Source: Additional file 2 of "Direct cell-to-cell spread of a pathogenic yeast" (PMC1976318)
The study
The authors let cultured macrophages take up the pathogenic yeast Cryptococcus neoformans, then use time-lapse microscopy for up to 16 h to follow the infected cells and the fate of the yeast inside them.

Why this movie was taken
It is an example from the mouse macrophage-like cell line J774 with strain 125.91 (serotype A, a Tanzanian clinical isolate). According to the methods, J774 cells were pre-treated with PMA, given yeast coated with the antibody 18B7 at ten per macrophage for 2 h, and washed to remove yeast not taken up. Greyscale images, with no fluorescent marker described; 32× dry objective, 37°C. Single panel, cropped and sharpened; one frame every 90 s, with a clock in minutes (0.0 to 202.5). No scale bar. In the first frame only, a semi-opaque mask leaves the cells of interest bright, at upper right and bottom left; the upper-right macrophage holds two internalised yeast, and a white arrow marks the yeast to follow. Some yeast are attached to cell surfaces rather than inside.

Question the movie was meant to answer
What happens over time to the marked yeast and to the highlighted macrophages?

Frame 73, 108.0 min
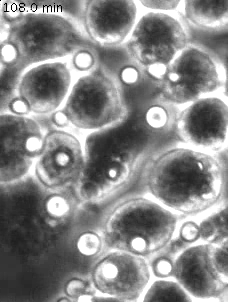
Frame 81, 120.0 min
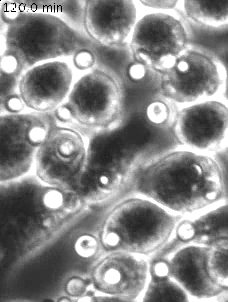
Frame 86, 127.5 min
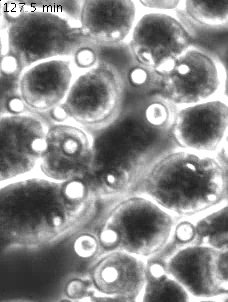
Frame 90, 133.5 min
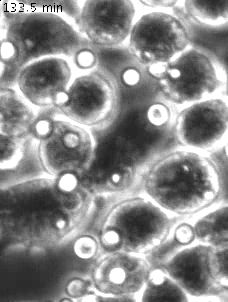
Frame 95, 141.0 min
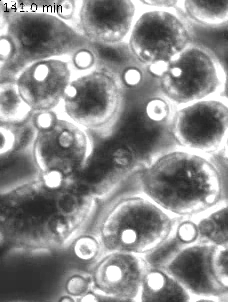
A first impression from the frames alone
The compartment goes from dark to pale and back to dark around the handover, so it may be briefly outside dense cytoplasm. Seen: the sphere is dark inside the donor tip at frame 78. At frames 81-82 it is a pale, low-contrast bulge with a fine outline beyond the donor's dense cytoplasm. It is dark again with a thin bright rim inside the recipient at frames 90-93. Inference: for a few minutes it lay in a very thin protrusion or outside both cells. Expulsion followed at once by uptake, or passage through a thin membrane sleeve, would both predict this more than fusion of thick cytoplasm would. Overlap with the edge yeast's halo could also lighten it.

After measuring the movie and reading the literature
Transferred yeast pales while between dense cell bodies
In one filmed transfer, the yeast's round compartment looked pale for about ten minutes while it lay beyond the thick part of either macrophage, which does not tell us whether it was briefly outside the cells.

The test that would settle the interpretation, a membrane-impermeant label, cannot be run on this movie. One control I relied on also came out only partly in favour. What follows concerns one transfer in one movie.

The compartment does go from dark to pale to dark between the macrophages. With the edge yeast masked, its median interior grey is 83 at frame 78, 126 at 81 and 152 at 82. It stays near 147 to frame 85, then falls through 104 at 88 to 61 at 92. The pale phase covers seven frames, about 10 min, longer than first noted. There are no repeated frames, exposure jumps or appreciable drift. Circle fits at frames 86-87 are no better than with no sphere present, and frame 82 is marginal, so identity there rests on position.

The sphere barely moves in frames 81-92. Dense donor cytoplasm withdraws from 10 to about 24 px from its centre, while the recipient's advances to contact at frame 85. In frames 82-85 its grey is close to its surroundings. So the first reader is right that it lay beyond dense cytoplasm.

Whether it lay outside the cells is untested. Bare substrate is dark and cell margins with their halos are pale, so pale does not mean medium. A second pale ridge lies outside the sphere's rim in 12 of 12 outward profiles at frames 81, 82 and 84, and by eye it continues the recipient's border; it could be an optical fringe. Against my reading, a sphere inside the donor early in the movie reached grey 120 in 7 of 35 frames but 140 in none, and never matched its surround. Thin cytoplasm alone may therefore not give the full depth, and I lower my confidence in it to about 60%.

The edge yeast's halo is confounded with time (Spearman -0.86), but interior further from that yeast is paler, so it is not the main cause.

In the one other movie the zone round the yeast never exceeded the movie median during transfer, although the yeast's core brightened. The geometry differs, so this test is weak.

The paper places transfer at about 115 min and uses the passage under a surface yeast at 124 min to argue that the yeast is intracellular. It does not mention the grey change; its only figure shows the other event. Fusion against expulsion with uptake is an existing debate: the 2007 papers favour fusion, and a 2022 paper states sequential exocytosis and phagocytosis. Only the grey time course is new, and it does not decide between them.

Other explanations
1. Brief exposure to medium (exocytosis, then immediate uptake). For: it was paler than the donor-internal sphere ever was, and later literature favours this route. Against: grey does not report exposure, because bare substrate at lower left is dark (45-60) and the pale zone is 130-170; the outer ridge. My earlier comparison with saturated surface yeast is withdrawn: those discs were selected for saturation, so no fraction can be given. About 25%.
2. Halo of the edge yeast. For: interior grey tracks its distance (Spearman -0.86, 15 autocorrelated frames), so they are confounded. Against: the part further away is paler (161 v 146 at frame 82, 164 v 144 at 83); over dense recipient cytoplasm the yeast's surround is already down to 80-87 at 12-14 px in the frames sampled from 79 to 84; similar distance gives different grey (146 at frame 85, 12 px; 104 at frame 88, 14 px). Contributor; about 10% as main cause.
3. Local focus change of the sphere. Global exposure, repeats and drift are excluded; local height is not testable in one plane. About 5% as main cause.
4. Wrong object in frames 86-87, and marginally 82. Frames 81 and 83-85 still carry the pale phase.
5. Membrane fusion (authors' view). Compatible with rival-free thin-margin passage; not tested by grey level.

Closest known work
Nearest: PMC9302974 (passages opened): transfer (Dragotcytosis) results from coordinated exocytosis then phagocytosis between adjacent macrophages. Same idea as the first reader's; it differs in not resting on this optical sign. Left as new: only the grey time course of one event.
PMC1976318 (opened): same movie and interval; no grey measurement; assumes fusion.
PMC1988836 (passages opened): parallel report in murine macrophages; says the yeast passes without exposure to the extracellular milieu; actin from both cells surrounds it.
PMC7692806 (passages opened): review; some researchers regard transfer as immediate engulfment of expelled yeast.
PMC6495551 (Dragotcytosis, 2019): tried, not in the open collection; known only through citations.
PMC6746390 (search opening only, not opened): phagosome transfer of conidia between leukocytes in zebrafish.

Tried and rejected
Halo as sole cause. Splice, repeat, exposure or drift. Paleness read as medium. Surface-yeast brightness as a reference: circular selection, withdrawn. Full equivalence with a sphere in the donor: failed, 0 of 35 frames at 140 or more. Circle fit as identity in every frame: fails at 86-87, marginal at 82. Repeat in Additional file 1: none, different geometry.

